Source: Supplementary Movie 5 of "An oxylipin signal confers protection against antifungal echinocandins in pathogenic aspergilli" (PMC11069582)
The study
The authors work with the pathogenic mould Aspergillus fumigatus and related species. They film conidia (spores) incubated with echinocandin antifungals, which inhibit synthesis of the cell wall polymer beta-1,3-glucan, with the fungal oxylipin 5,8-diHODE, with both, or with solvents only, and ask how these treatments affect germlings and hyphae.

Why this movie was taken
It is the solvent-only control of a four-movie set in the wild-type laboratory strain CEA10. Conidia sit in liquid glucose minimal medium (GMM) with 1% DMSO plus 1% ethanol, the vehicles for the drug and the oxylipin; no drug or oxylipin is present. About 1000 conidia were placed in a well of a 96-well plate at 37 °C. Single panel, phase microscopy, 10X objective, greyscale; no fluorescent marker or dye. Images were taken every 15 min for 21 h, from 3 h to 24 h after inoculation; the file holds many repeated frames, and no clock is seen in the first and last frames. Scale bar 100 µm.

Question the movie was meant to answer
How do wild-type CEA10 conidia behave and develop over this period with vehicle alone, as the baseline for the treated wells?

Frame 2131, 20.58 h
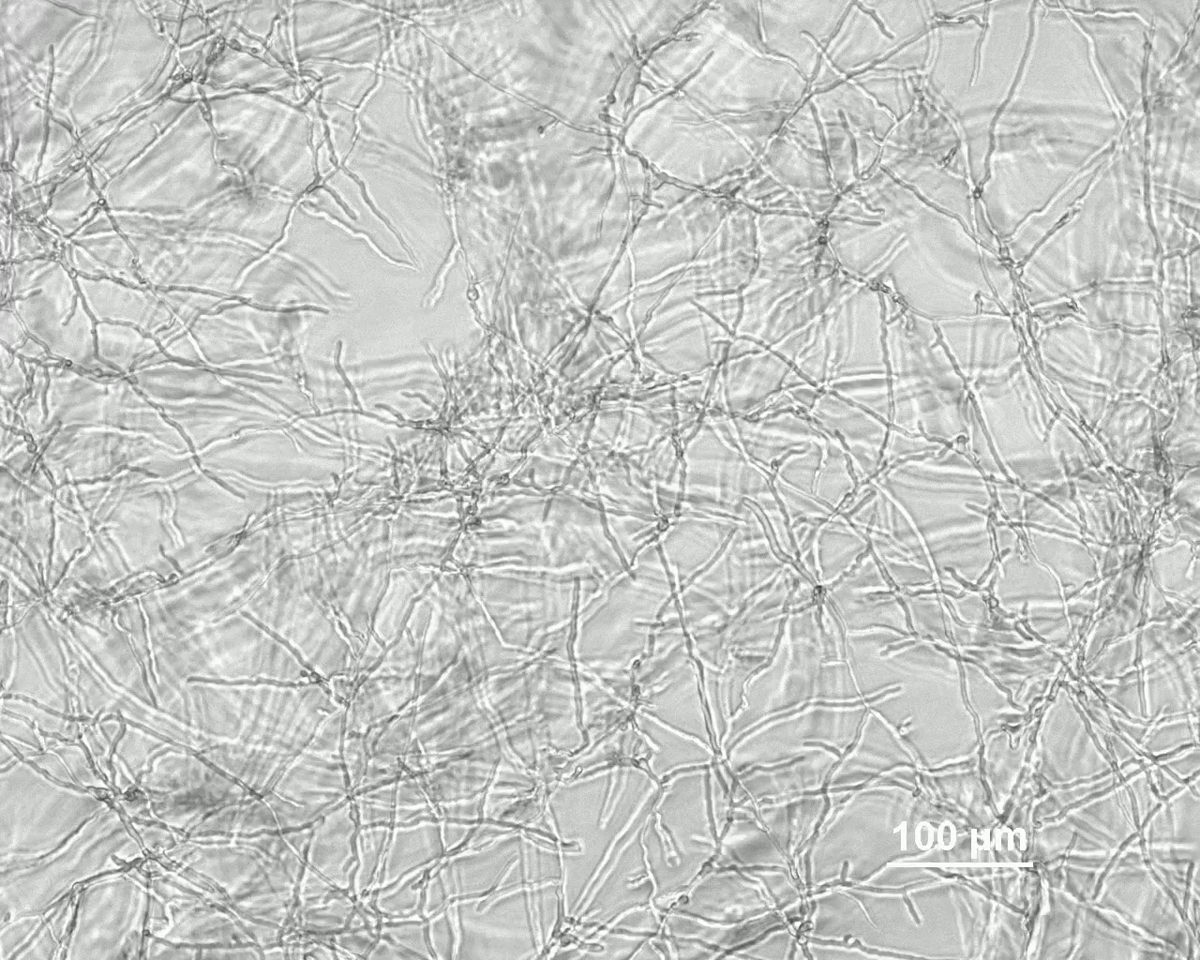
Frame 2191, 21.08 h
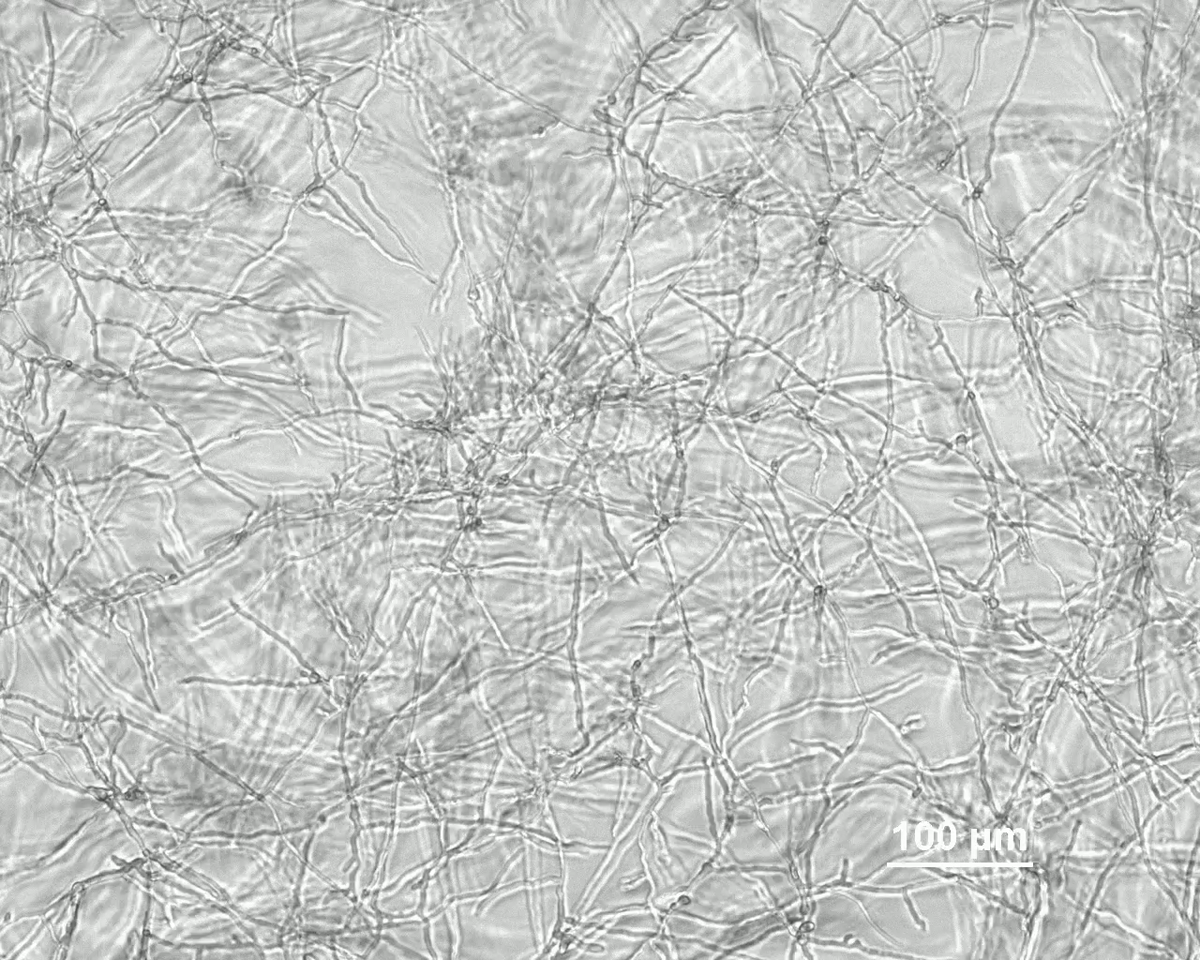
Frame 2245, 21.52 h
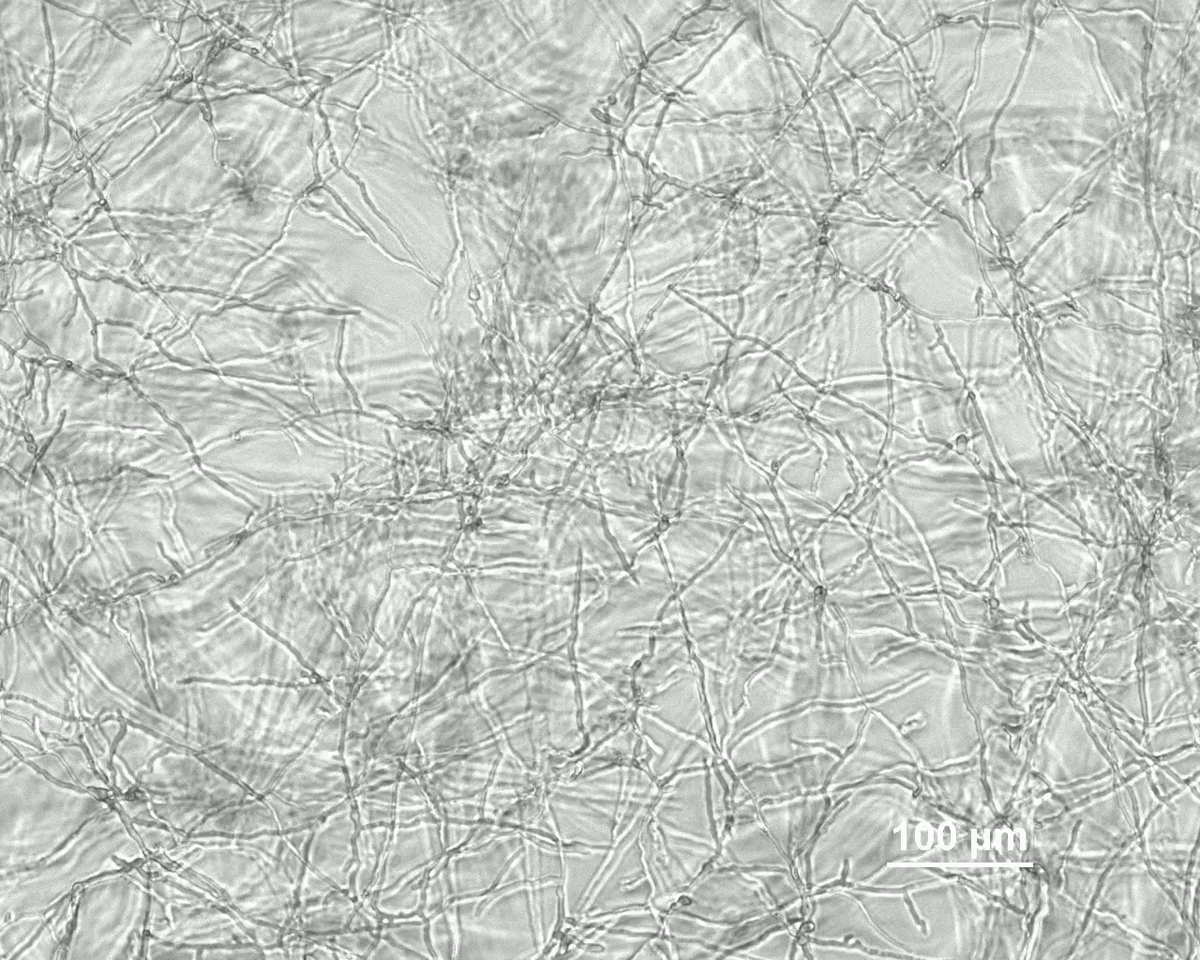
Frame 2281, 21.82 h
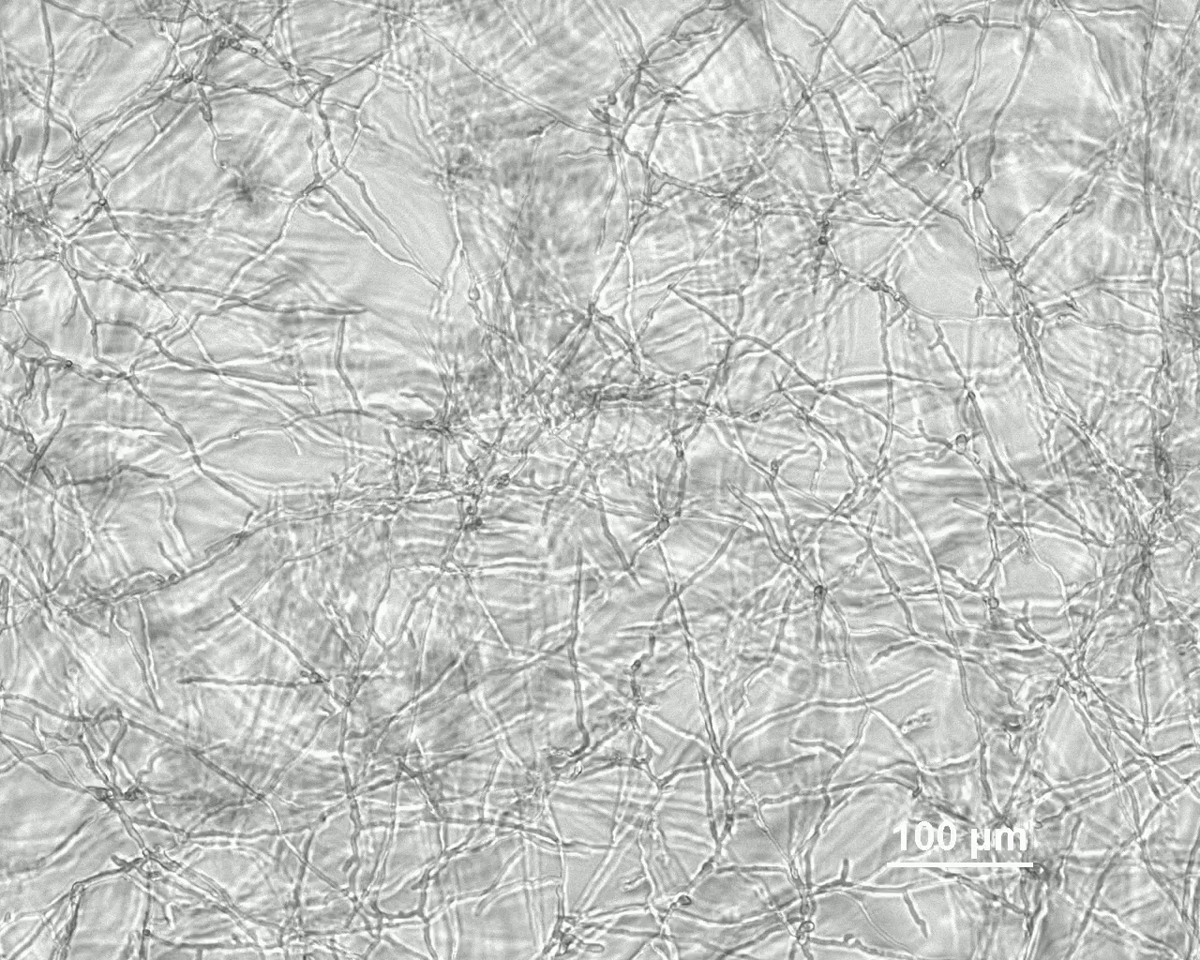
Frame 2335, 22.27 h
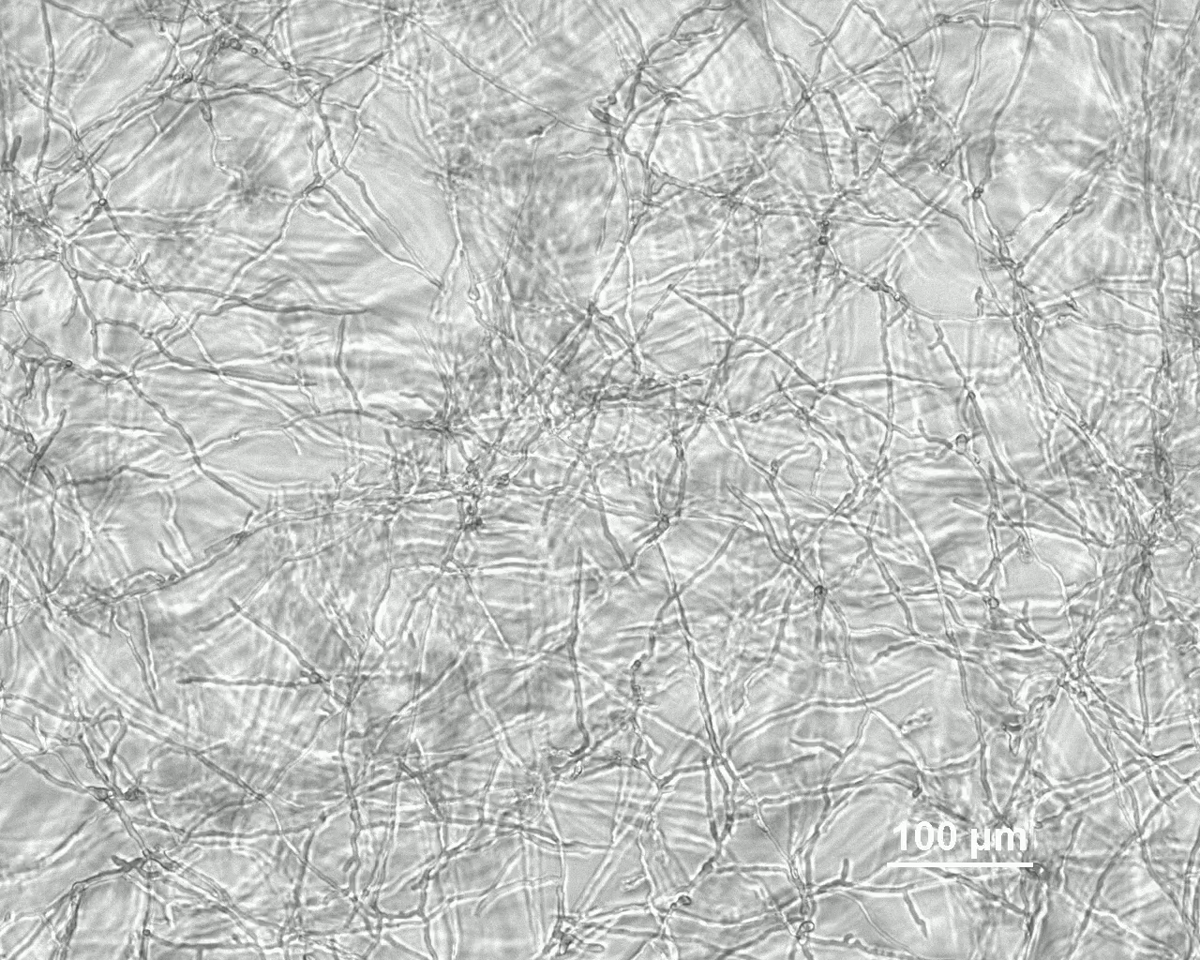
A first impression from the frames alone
Tips across the mycelium slow almost together at about 21 h and hold without visible damage. Seen: the mesh changes strongly from exposure to exposure until about 21.0 h, then frames from 21.08 to 24 h are nearly the same, with only a few tips creeping on. Paused ends stay sharp and keep their width, with no swelling or lysis. Crowding alone should stop tips one by one as each meets neighbours, yet tips beside open floor stop as well. Inference: a shared limit such as oxygen is likely, because a dense submerged mycelium in a static well can use oxygen faster than it diffuses in. Nutrient loss, pH or a secreted inhibitor could look the same. A pause without death also matters for reading drug effects, since late growth arrest would not by itself show toxicity.

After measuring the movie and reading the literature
Crowded mould slows near the well floor
When untreated mould fills the bottom of a small still well, the threads that could be followed near the floor slowed and stopped within about an hour of each other, even with free floor ahead and with no visible damage; why they stop was not measured, but shortage of oxygen in the dense culture is a likely cause.

What cannot be said comes first. No oxygen, pH, glucose or inhibitor measurement exists here, and no well varies inoculum alone, so the cause is untested. The claim that frames from 21.08 to 24 h are almost unchanged is wrong in part: blurred hyphae still fill the last clearing, the field darkens to the end, and two tracked tips creep on.

The slowing itself is real. A mould in a still well first covers the floor, then grows upwards. In the solvent control, similarity between successive exposures steps from 0.78 to 0.87 at 21.1-21.25 h and passes 0.9 later, without drift or loss of fine detail at the drop. Twenty tiles fall mostly within 1.25 h, unrelated to local cover in a weak test. Kymographs show slowing, not a sudden freeze. Of nine hand-picked paths in this movie, four had free floor ahead in the focal plane, and all four slowed before contact. In the 5,8-diHODE CEA10 well, four of six paths were readable with free floor ahead, and all four stopped at 22.0-22.25 h. The other seven paths met, crossed or lay beside neighbours or could not be read. Tips that left focus could not be sampled, and blurred hyphae later overlie the stopped ends.

At field level, four of four dense wells slowed and neither sparse caspofungin well did by 24 h. The Af293 wells, in richer medium, slowed four to five hours before the CEA10 wells at a broadly similar but higher-or-equal stage of floor filling (0.42-0.51 against 0.53-0.59). Cotreated germlings still lengthened at 24 h. This speaks against an incubator fault and for a limit tied to culture density. Strain and medium change together, however, and drug separates dense from sparse wells.

I favour a shared limit at the floor (about 70%), with oxygen the likeliest cause (about 45%). Published electrode profiles find under 5% oxygen where most biomass lies in static cultures in the same medium, and CEA10 submerged cultures shift towards fermentation by 24 h. Nutrient or pH change, and crowding in three dimensions, remain open.

The source paper does not discuss it; its survival assays end at 16 h. The nearest paper reports a focal-plane plateau at 22-24 h in 96-well A. fumigatus. What is left as new is small: single floor tips slowing nearly together with free space ahead. A fair test would vary inoculum and depth in one strain and medium, image several planes, and aerate or replace medium at 22 h.

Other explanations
Bulk nutrient loss, pH change or secreted inhibitor: about 25%. Equally field-wide. Against it only the indirect signs of growth above the floor.
Contact, contact-free sensing of neighbours above, and growth leaving the focal plane: about 25% as main cause, and a sure contributor (B, G in Movie 5, f in Movie 6). For: by 24 h out-of-focus hyphae lie over every stopped tip, so 'free ahead' holds only for the focal plane; the change measure also falls when hanging hyphae become entangled. Against: 8 of 8 free-ahead tips slow in focus.
Incubator, stage or timing fault: about 3%. For: Movies 5 and 6 both change near index 73. Against: Movie 8 shows no dip, Movie 6 tips stop at 22.0-22.25 h, and Af293 wells slow 4-5 h earlier. That all CEA10 movies share one plate run is assumed.
Focus, drift, repeated or spliced frames: about 2%.
Solvent effect: not separable, as no solvent-free well was filmed; normal growth for hours makes it an unlikely timer.

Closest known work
NEAREST: PMC6538782 (opened): phase time-lapse of moulds in 96-well plates; without caspofungin, Af293 and an FKS1 mutant reach a hyphal-length plateau '(in the focal plane)' after 22-24 h, and the authors relate plateaus to inoculum and out-of-focus growth. Same: late floor-plane plateau in a still well. Differs: summed length, not single tips; no cause measured. Left as new: smooth, near-simultaneous slowing of single floor tips with free floor ahead (8 tips, 2 wells).
PMC8389518 (opened): review; basal mycelium then vertical hyphae, with oxygen and metabolic gradients along the vertical axis. No timed tip arrest in the passages read.
PMC9040767 (opened): microelectrode, static GMM, 24 h; the depth holding most biomass is under 5% O2. Different vessel and inoculum, no tips tracked.
PMC12724364 (opened): CEA10 submerged biofilms, 12-30 h; respiration transcripts fall and fermentation rises by 24 h. No tip imaging in the passages read.
PMC8545126 (abstract only): hypoxia and biofilm architecture.

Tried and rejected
Raw frame differences rejected: repeated frames and compression steps dominate. Drift, focus and splice tests negative. Local cover did not predict tile timing (weak, 20 tiles). Automatic front finder failed on 4 of 7 paths at index 72-73 (A, B, C, G) and near the path end for E; kymographs used instead. On review, tip D was withdrawn from the free-ahead group because it had crossed a hypha, and A was added. Movie 6 paths e and f gave no usable front. Incubator failure rejected. Searches 20-22, 30, 36 found plateau and hypoxic-biofilm papers but none on near-simultaneous floor-tip slowing.

